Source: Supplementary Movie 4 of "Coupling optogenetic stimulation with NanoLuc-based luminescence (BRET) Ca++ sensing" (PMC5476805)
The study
The authors build a genetically encoded luminescent calcium sensor, CalfluxVTN (Venus, troponin C and NanoLuc luciferase), which needs no excitation light, and test it in cultured cells, neurons and brain slices, including together with light-activated optogenetic probes.

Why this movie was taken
It is part of the test of the sensor paired with a channelrhodopsin. Cultured primary rat hippocampal neurons express CalfluxVTN and CheRiff, a blue-light-activated channelrhodopsin-2 variant, and are given the luciferase substrate furimazine. Blue light pulses (470 ± 30 nm; 1 s in the matching figure) are given repeatedly and appear as grey flashes; otherwise imaging is in darkness. It is a single panel, 40x objective. Colour is the BRET ratio (yellow divided by blue emission), from black/blue/purple (low) through red and orange to yellow/white (high), bar 0 to 6; a higher ratio means more calcium. Blue and yellow images were taken by switching filters. The caption gives 2 Hz acquisition (the related figure panel says 1 Hz); no clock or scale bar is visible in the frames supplied.

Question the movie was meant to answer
Does calcium in these neurons change in relation to the light pulses, and if so when, where and for how long?

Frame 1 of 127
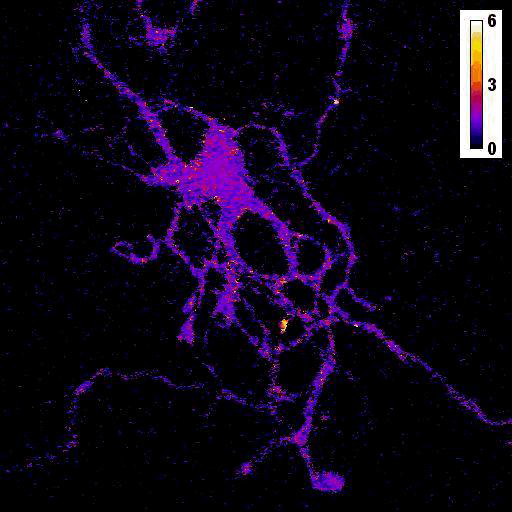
A cultured hippocampal neuron sits at rest here, its cell body giving off branching, looping neurites, with parts of other labelled cells or processes probably at the edges. Neurons of this kind hold free cytosolic calcium near 100 nM, thousands of times below the outside level, using membrane pumps, exchangers and ER uptake. When calcium enters, it binds troponin C in CalfluxVTN, whose shape change improves energy transfer from furimazine-burning NanoLuc to Venus, raising the BRET ratio. Because the sensor makes its own light, calcium can be read in darkness without continually exciting CheRiff. A blue pulse should open CheRiff, let cations in and depolarise the membrane; voltage-gated calcium channels, spiking and glutamate receptors would probably supply most of the calcium, with a smaller share through CheRiff itself. The experiment asks whether calcium follows each pulse, where, and how fast it is cleared.

At this moment no flash is visible, and the ratio is low and fairly even, roughly 1.5 to 2 in the soma and similar along the neurites, which fits resting calcium. The speckle in thin processes is probably photon noise. One small spot among the neurites reads far higher; it could be a damaged, calcium-loaded fragment or a ratio artefact, and one frame cannot tell.

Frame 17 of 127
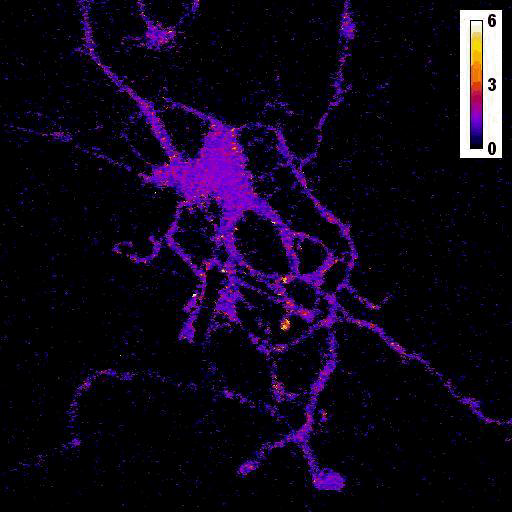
The neuron stays at rest: soma and neurites hold a CalfluxVTN ratio near 1.5 to 2 throughout, with no rise spreading along any branch and no light flash in the frames shown. Over roughly 8 to 16 s, depending on which stated frame rate is right, calcium leak and extrusion are evidently in balance. Spontaneous bursts in cultured hippocampal neurons usually leave calcium raised for a second or more, so strong firing is unlikely here, although single spikes could be lost in the noise. The quiet also suggests that the sensor's own blue luminescence is not driving CheRiff strongly enough to load the cell with calcium. This makes a good baseline for the pulses.

The small high-ratio spot among the neurites persists in the same place, so it is not a passing calcium transient or random photon noise. A sealed, calcium-loaded fragment or a local fault in the ratio, such as aggregated sensor, both remain possible.

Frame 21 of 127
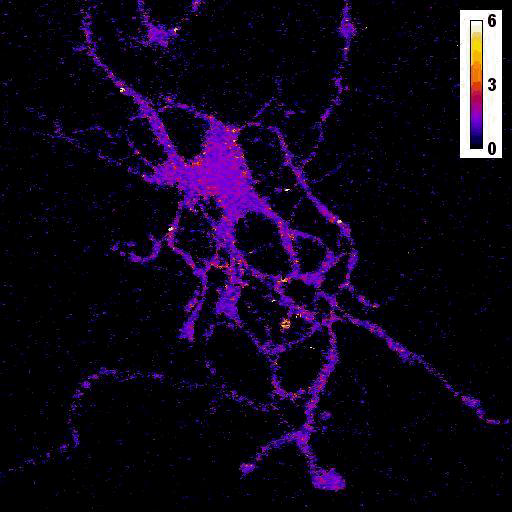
The neuron is still at rest: the soma, the neurites and the labelled structures at the edge of the field all hold a CalfluxVTN ratio near 1.5 to 2, and no light flash appears. Calcium entry and removal stay balanced for another 2 to 4 s, which extends the dark baseline.

Single very high points along the branches change position from frame to frame and never spread or outlast one frame. Brief synaptic or spine calcium signals could look like this, but similar points also turn up off the cell, so they are more likely ratio noise where few photons are collected.

The high-ratio spot among the neurites stays put, and a weaker one holds its place where fine neurites cross nearby. Their flicker is no larger than the noise, so neither behaves like a calcium transient; fixed debris, a calcium-loaded varicosity or aggregated sensor all remain possible.

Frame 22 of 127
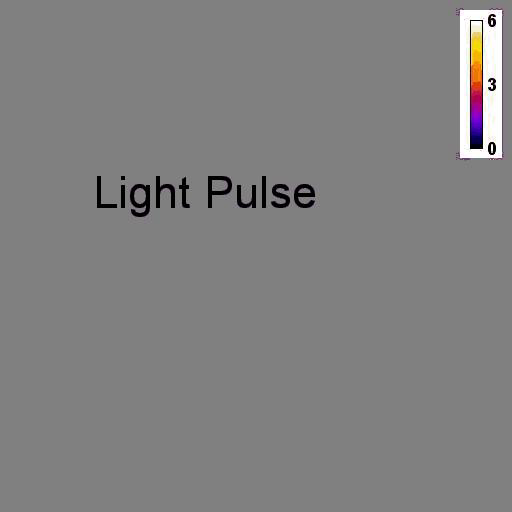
The neurons now receive blue light, the first pulse in the frames supplied, but their calcium cannot be read because the pulse marker replaces the ratio image; stimulation light would swamp the sensor's faint luminescence. The last readable state, just before the pulse, was the resting ratio of about 1.5 to 2 throughout soma and neurites.

In other work, CheRiff opens within milliseconds of blue light and passes an inward cation current that peaks and then settles to a lower plateau. If the pulse lasts 1 s, as in the matching figure, this cell is probably depolarised throughout, firing repeatedly or perhaps slipping into depolarisation block as its sodium channels inactivate. Voltage-gated calcium channels would begin filling soma and dendrites during the light, so the onset falls in this blind interval. The first dark frame will show only what calcium remains, and a rise shared by soma and neurites would support cell-wide depolarisation.

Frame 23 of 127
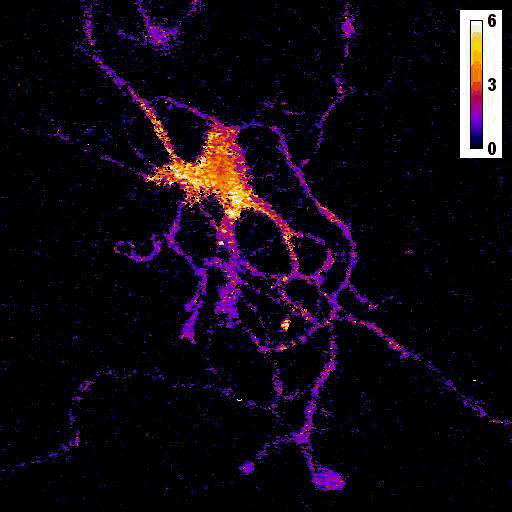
The neuron has loaded with calcium during the blue pulse: in the first dark frame the CalfluxVTN ratio in its soma has jumped from about 1.5 to roughly 3.3 overall, and to about 5 where neurites leave the cell body. CheRiff current probably depolarised the cell and opened voltage-gated calcium channels, though the frames cannot separate these from calcium passing through CheRiff or glutamate receptors.

The rise extends into the thick proximal neurites and fades along them. Distal branches gain only about 0.2 to 0.3, a small swelling on a thin neurite at the edge of the field gains a similar amount, and the rounded structures at branch ends barely move. That unevenness argues against a light afterglow, which should raise the ratio everywhere. Thin processes may have admitted less calcium or, with more membrane per volume, already pumped it out; some may belong to cells lacking CheRiff. So the pattern does not rule out cell-wide depolarisation.

The somatic centre, near 3, lags the neurite bases, perhaps because the nucleus fills later; in other cultured hippocampal neurons a depolarisation signal reached dendrites first and the nucleus last (PMC9795003). The persistent bright spot looks unchanged, so it is not following the response.

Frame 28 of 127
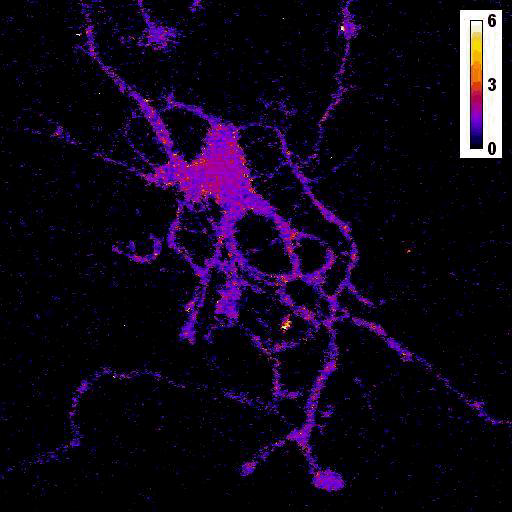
The neuron is clearing its calcium load in the dark: the somatic CalfluxVTN ratio falls from about 3.3 to near 2.2 within two frames, then eases to about 1.8 by the fifth (roughly 2.5 to 5 s, depending on the frame rate), still a little above its resting 1.5. In other work CheRiff closes within tens of milliseconds of light-off, so this decay probably reflects removal by plasma-membrane pumps, sodium-calcium exchange, ER and mitochondrial uptake. The ratio is not linear in calcium, and slow release from troponin C may stretch the tail.

Calcium falls first in the neurite bases and somatic edges, while the soma's centre, initially lower than those bases, barely changes for one frame and then stays raised longer. This fits small compartments clearing faster. A nucleus that fills and empties late would fit too, although uncaging work in hippocampal neurons found no measurable delay at the nuclear envelope (PMC1950097), so distance from the membrane or somatic thickness may be enough. No new rise appears, so the pulse set off no visible lasting afterdischarge, and the persistent bright spot again ignores the transient.

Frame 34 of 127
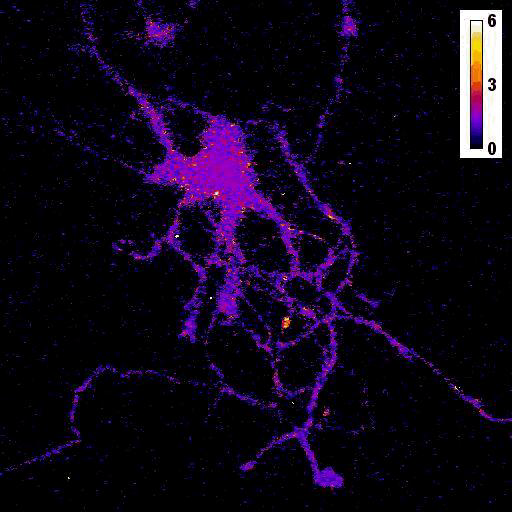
The neuron has finished most of its recovery and is settling back to resting calcium in the dark. The somatic CalfluxVTN ratio drifts from about 1.7 to just over 1.6 across these six frames (3 to 6 s), against 1.5 before the pulse, while the neurites already sit at or close to their resting level. The fast fall came in the first few frames after the pulse, and this shallow remainder is only slightly larger than the noise. It could be pumps working slowly at low calcium, mitochondria releasing calcium they took up, or a late-emptying nucleus.

Brief high points along the somatic margin do not spread into the neurites or persist, so they are probably ratio noise or slight mismatch between the sequential filter images, not new calcium entry. With no rebound in soma or neurites, the cell shows no sign of sustained firing after the light and no large lasting overload, leaving it near baseline for another pulse.

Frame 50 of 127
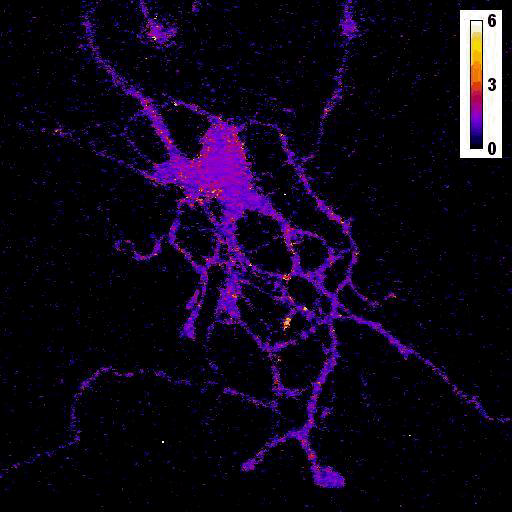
The neuron is nearly back at rest and holding there in the dark: the somatic CalfluxVTN ratio eases from about 1.65 to 1.6, within about 0.1 of its pre-pulse 1.5, and the neurites stay level near their own resting value. Over these 8 to 16 s calcium leak and removal come back into balance, so the load from the pulse was almost entirely reversible; the small remainder is close to what this sensor can resolve. No flash and no new rise appears in any frame of the interval.

High points along the somatic margin shift from one side to another and do not invade the neurites, which supports noise or filter mismatch over local calcium entry. The persistent bright spot only flickers in place.

This silence ties the earlier rise more firmly to light. In other work, channelrhodopsin-2 variants need seconds of darkness to recover from desensitisation, so CheRiff has probably regained much of its responsiveness.

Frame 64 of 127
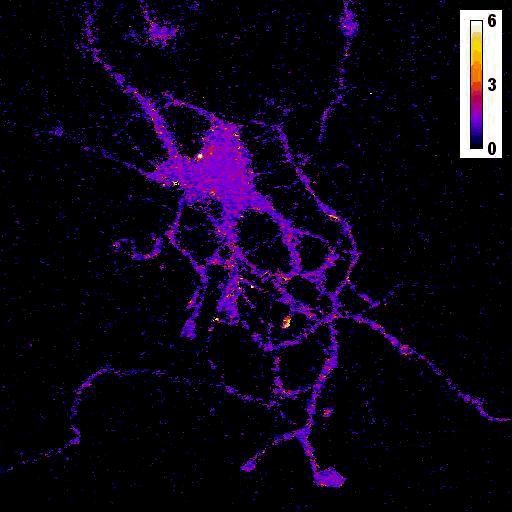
The neuron stays at rest in the dark, with the CalfluxVTN ratio near 1.6 in the soma and much the same along the neurites, and no light flash appears. These 7 to 14 s bring the wait since the pulse to about 21 to 42 s. The load has not returned, so there is no sign that calcium taken up by ER or mitochondria is leaking back fast enough to outpace the membrane pumps, or that the pulse triggered delayed bursting.

The soma has settled within about 0.05 of its level before the pulse, a difference too small to call a lasting change from one pulse. Thin neurites are traced as completely as at any time so far, so the sensor still has enough furimazine to report a rise in fine processes.

Very bright points at the somatic margin and along the neurites each fade by the next frame shown without spreading, so they are probably noise; the fixed spot is unchanged.

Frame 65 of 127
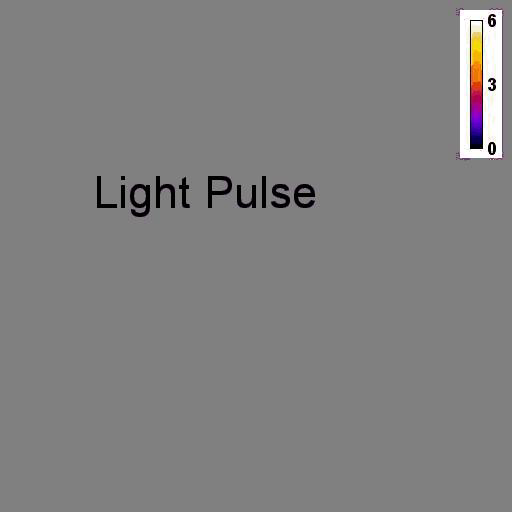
The neuron receives its second blue pulse in the frames supplied, about 43 frames (21 to 43 s) after the first. The pulse marker hides its calcium, so any entry during the light goes unread. It met the light from rest, with the CalfluxVTN ratio near 1.5 to 2 in soma and neurites one frame earlier.

CheRiff is presumably depolarising the membrane again. After this much darkness, most of its channels should have returned to the fully responsive dark state, and in other work voltage-gated sodium and most calcium channels recover from inactivation within seconds. The machinery is therefore probably close to its first-pulse condition.

That makes this pulse a test of repeatability. A similar rise, again strongest where neurites leave the soma, would tie calcium entry to light and make that pattern a property of the cell. A smaller one could mean residual CheRiff desensitisation, lasting calcium-channel inactivation or light damage.

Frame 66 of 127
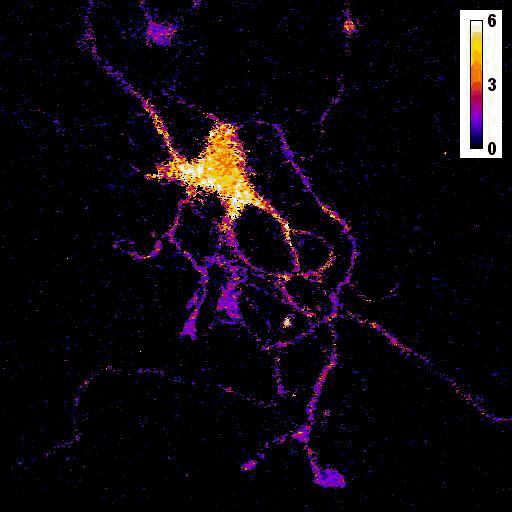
The neuron has loaded with calcium again, and more strongly: in the first dark frame after the second pulse, the CalfluxVTN ratio in its soma reads about 4.5 overall and about 5.5 at a neurite base, from about 1.6 just before the light. The first response read about 3.3 overall, so residual CheRiff desensitisation, lasting calcium-channel inactivation or light damage has not visibly weakened it. More spikes, less cleared calcium or a frame taken sooner after light-off could each make this rise larger.

The somatic pattern repeats. Calcium is highest where neurites leave the soma, lower at the somatic centre, and fades along the proximal branches. This time it also reaches further: distal branches climb from about 1.6 to about 2, and the small swelling on a thin neurite at the field's edge reaches about 2.4, so depolarisation or spikes probably invade distant processes. The rounded structures at the branch ends still hardly change. A repeated somatic gradient points to fixed features, such as channel density, branch geometry or a slow-filling centre. A chance spontaneous burst at both pulses now looks unlikely.

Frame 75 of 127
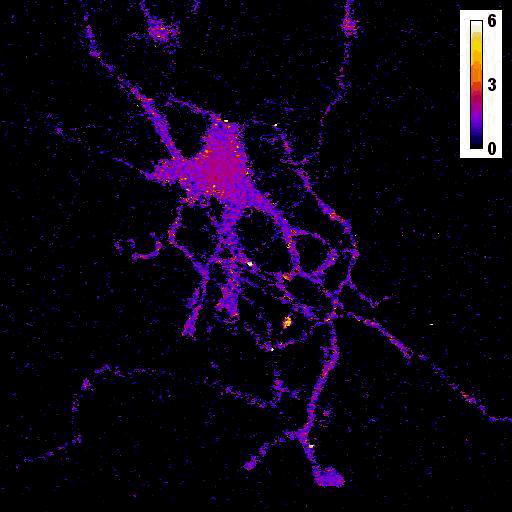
The neuron is clearing its second calcium load in the dark. The somatic CalfluxVTN ratio falls only a little in the first frame, from about 4.5 to 4.2, then drops to 2.9 in the next, 2.5 in the one after, and eases to about 1.8 by the end (4.5 to 9 s in all). This repeats the fast-then-slow recovery seen before, so pumps, exchange and organelle uptake still work after two loads. Since even the second dark frame exceeds the first frame after the earlier pulse, sampling delay alone does not explain the larger response; the cell probably took in more calcium.

The spatial gradient reverses again: the neurite bases fall steeply while the soma's centre holds at about 4.3 for two frames, and the centre then stays highest while the proximal neurites return towards rest. That strengthens the case for a slow central compartment, the nucleus or simply thick cytoplasm with little membrane per volume. Distal branches settle within several frames, and the swelling at the field's edge fades more gradually, from about 2.4 to 2 by the fifth frame. No renewed rise follows, so there is again no sign of afterdischarge.

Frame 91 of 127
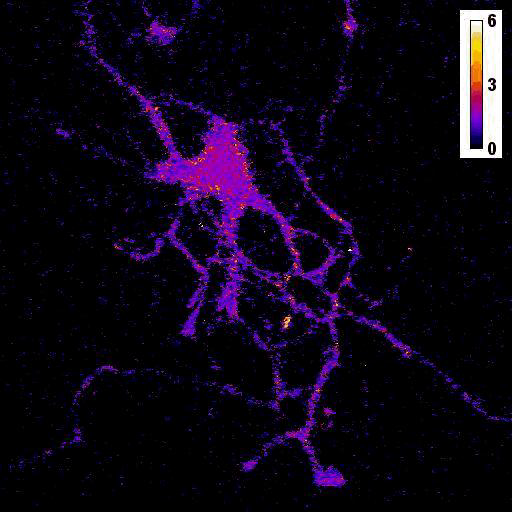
The neuron approaches rest after its second load, but does not settle quite where it began. The somatic CalfluxVTN ratio slips from about 1.8 to 1.7, against about 1.6 before this pulse and 1.5 before the first, while the neurites are close to rest. The somatic centre loses most of its lead over the rest of the cell body, as expected if a slow central compartment finishes emptying last.

By now 13 to 26 s have passed since the second pulse, and the tail is higher than at the same stage of the first recovery. The larger load may still be leaving mitochondria or ER, or extrusion may be slower; in other work CheRiff itself acidifies neurons, with recovery taking minutes (PMC10558203), but whether that slowed clearance here is a guess. A slow drift in the sensor's readout could add to the offset. No later rise suggests rebound firing, so this is a small incomplete reset and not overload.

Warm patches on neurites beside the soma average below 2 and do not spread, so they are not clear local calcium events.

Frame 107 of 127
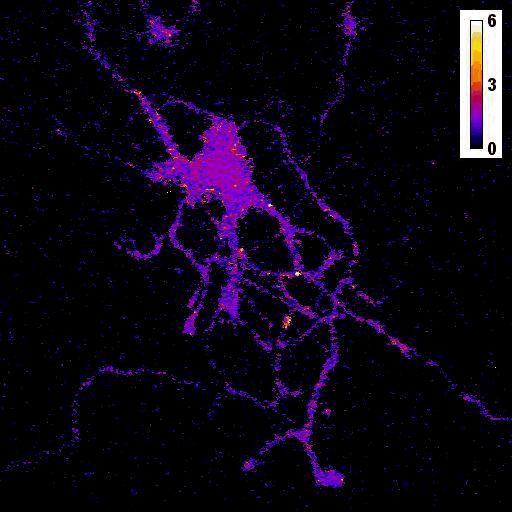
The neuron holds steady in the dark at a slightly higher set point: its soma keeps a CalfluxVTN ratio of about 1.7, the neurites sit a little lower near 1.6, and no light flash appears. This brings the wait since the second pulse to about 21 to 42 s, nearly the gap between the first two pulses. At the same delay after the first pulse the soma read just under 1.6, so a small residue, about 0.1 in ratio, remains. Its restriction mainly to the cell body, with little change in the rounded end structures, fits slow somatic clearance better than a shift of the whole image. A slow change in the sensor or its background is not excluded.

Calcium entry and extrusion are matched again, with no sign of delayed bursting. Two long quiet gaps, each broken only by a light-linked rise, make spontaneous network activity an unlikely source of those rises, although single spikes could still go unseen. Short warm patches on crossing neurites come and go and look like noise; the persistent bright spot still only flickers in place.

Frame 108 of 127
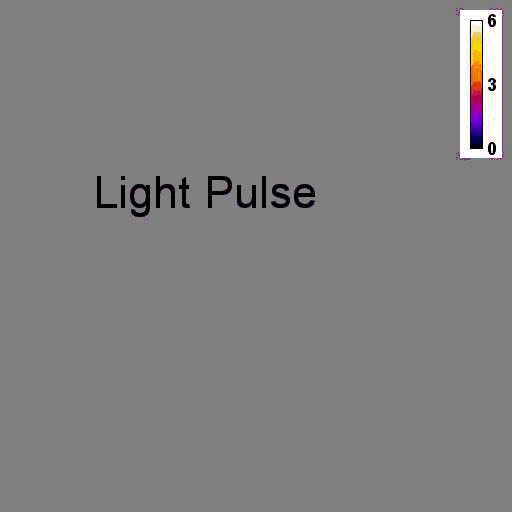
The neuron receives its third blue pulse in the frames supplied, 43 frames after the second, the same spacing as between the first two. The pulse marker again hides any calcium entry. One frame earlier the CalfluxVTN ratio was about 1.7 in the soma and slightly lower in the neurites, so the cell meets this pulse from a slightly higher baseline than the 1.5 and 1.6 that preceded the others.

CheRiff is presumably passing inward current again. In other work, calcium-activated potassium currents that restrain firing after a burst last from a fraction of a second to many seconds, up to about 30 s for the slowest in hippocampal pyramidal cells (PMC8730529), so most of that brake should have faded after this much darkness, though some may linger.

With the interval matched, a smaller rise this time would suggest slow, cumulative loss, such as light damage or CheRiff not fully recovered, while a similar one would mean the gap is long enough for responsiveness to reset. Either way, without a cell lacking CheRiff in this movie, a direct effect of blue light on the cell is not excluded.

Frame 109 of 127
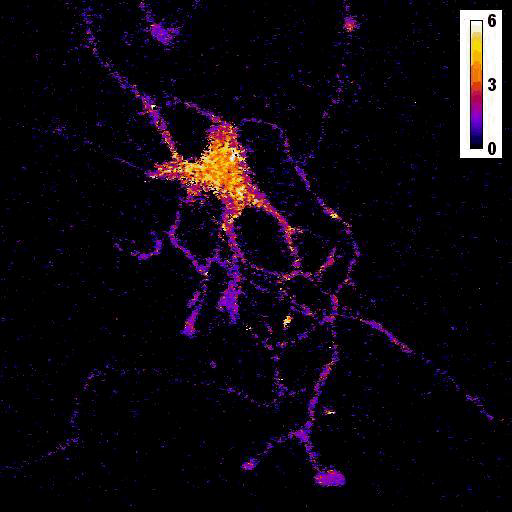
The neuron has loaded with calcium for a third time: from about 1.7 before the light, the somatic CalfluxVTN ratio reads roughly 3.6 overall in the first dark frame. That is near the first response, about 3.3, and clearly below the second, about 4.5. Response size thus varies from pulse to pulse with no steady decline, which gives no clear sign of cumulative light damage or incomplete CheRiff recovery. Three pulses, each followed by a rise, make the link to light firm.

The spatial pattern is different this time. The soma's centre, near 3.7, is as high as its surroundings, while the neurite bases read only about 2.6, roughly half to four-fifths of their earlier peaks. This frame may fall slightly later after light-off, when the bases have begun clearing and the centre has filled; weaker dendritic entry is also possible. So the base-high gradient is not fixed at this sampling rate. Distal branches again rise modestly, to about 1.8 to 2, and the swelling at the field's edge reaches about 2.1, while the rounded branch ends change little.

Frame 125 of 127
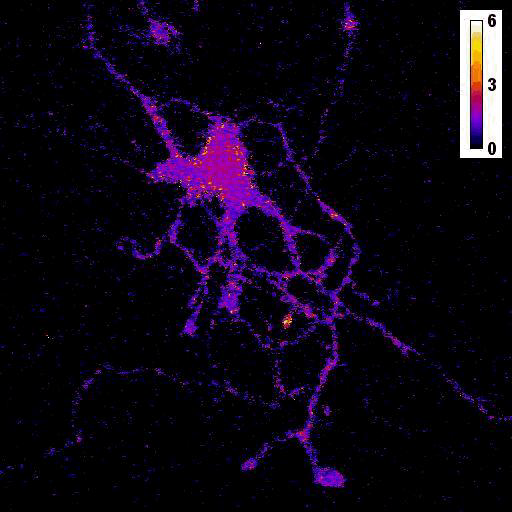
The neuron is clearing its third calcium load and approaches rest. The somatic CalfluxVTN ratio drops from about 3.6 to around 2.3 within three frames, then eases to about 1.8 over the rest of these 8 to 16 s. The fast phase resembles the earlier ones, falling by half within three frames, so pumps, exchange and organelle uptake still work quickly. The tail differs: about 11 to 17 frames after the light it sits near 1.8, compared with about 1.6 after the first pulse and slightly under 1.8 after the second. Calcium may be reset less completely with each pulse, although sensor drift could contribute. No renewed rise suggests afterdischarge.

The neurite bases again return towards rest before the soma's centre, although one proximal neurite stays patchily raised at first. This lag recurs even though the third response's early pattern differed, so it is the sturdier feature; a slow nucleus or simple somatic thickness could explain it. The soma starts lower than at the same point after the second pulse, but its later tail is no lower, so later sampling alone does not explain the difference.

In this cell, then, calcium rises with each visible pulse, mainly in soma and proximal neurites, and mostly clears within seconds.

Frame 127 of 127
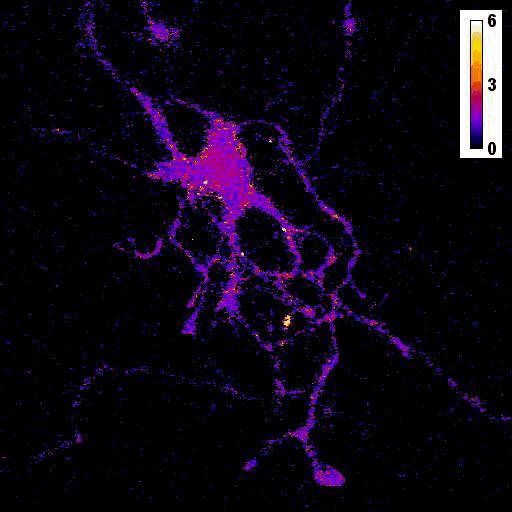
The neuron sits in the shallow tail of its third recovery, with no clear change over these last 1 to 2 s. The CalfluxVTN ratio stays near 1.8 in the soma, slightly above the 1.7 that preceded this pulse and the 1.5 at the start, while most neurites are close to rest. Removal is probably now almost matched by resting leak, so any remaining fall is smaller than the noise. The movie ends about 10 to 19 s after the pulse, too soon to show whether the soma would settle at a higher level again.

New bright points on the soma and neurites last a single frame and also appear off the cell, so they do not suggest renewed calcium entry.

Overall, this cell's calcium rises with all three visible pulses, mainly in the soma and proximal neurites and more weakly in distal branches, and mostly clears within about five to ten frames. CheRiff-driven depolarisation is the likeliest cause, but the movie has no CheRiff-free cell or channel blocker to prove it or identify the entry route.

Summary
A cultured hippocampal neuron holds cytosolic calcium low by pumping, exchange and organelle uptake. CalfluxVTN reports calcium through troponin C, which changes energy transfer from NanoLuc to Venus, so the cell can be read in darkness. The soma rested at a ratio near 1.5 until three blue pulses, at frames 22, 65 and 108 (about 10.5, 32 and 53.5 s at 2 Hz; double at 1 Hz). In the first dark frame after each, it read about 3.3, 4.5 and 3.6, with up to about 5.5 at the neurite bases, a rise in proximal neurites and a smaller one in distal branches. CheRiff probably depolarised the membrane and opened voltage-gated calcium channels. Calcium then fell by half within about three frames and was mostly cleared within five to ten, the neurite bases generally leading the somatic centre. Quiet baselines followed the first two pulses, but the soma settled slightly higher, near 1.6 and then 1.7; the movie ended at about 1.8, in the tail of the third recovery.

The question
Yes: calcium in the soma and proximal neurites rises with every visible pulse and mostly clears within about 2.5 to 10 s. Frames 22 to 23, 65 to 66 and 108 to 109 show the rises; frames 23 to 34, 66 to 91 and 109 to 127 show the recoveries. Quiet frames 1 to 21, 50 to 64 and 91 to 107 make coincidental firing unlikely. The movie answers when and where clearly for one neuron, but only partly overall. Onset and true peak are hidden by the pulse marker, the frame rate is uncertain (each pulse fills one frame, which would suit a 1 s pulse at 1 Hz), and no CheRiff-free cell or channel blocker is shown, so cause and entry route remain inferred.

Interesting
The response is strongest near the soma but not confined to it. Distal branches rise modestly, most after the second pulse, and a small swelling on a thin neurite at the field's edge rises after all three, to about 2.4 at most, while the rounded branch ends barely change. Distal membrane may admit less calcium or clear it before the first dark frame, or some processes may belong to CheRiff-negative cells. I am confident of the pattern, not the cause. Tracing single cells, mapping CheRiff and faster imaging would test this.

The somatic centre stays raised after the neurite bases recover, all three times. In other cultured hippocampal neurons the nucleus follows dendrites and cytoplasm after depolarisation (PMC9795003), but uncaging work found no measurable barrier at the nuclear envelope (PMC1950097). Somatic thickness could do the same; my confidence in a nuclear cause is low to moderate. Confocal imaging with nuclear-targeted and nucleus-excluded sensors would separate them.

The somatic baseline steps up slightly after the pulses, from about 1.5 to 1.6 to 1.7, while the rounded ends change little. Slow organelle release or slowed extrusion could do this; CheRiff is known to acidify neurons for minutes (PMC10558203), but a link here is a guess, and sensor drift is possible. Confidence in the step is fairly high, in its cause low. A CheRiff-free cell given the same light would test it.

Resting calcium stays low although NanoLuc emits blue light inside CheRiff-bearing cells. The sensor probably drives CheRiff too weakly to load calcium, though subthreshold depolarisation would go unseen; my confidence is moderate. Patch recordings during furimazine addition, with and without CheRiff, would reveal any such current.

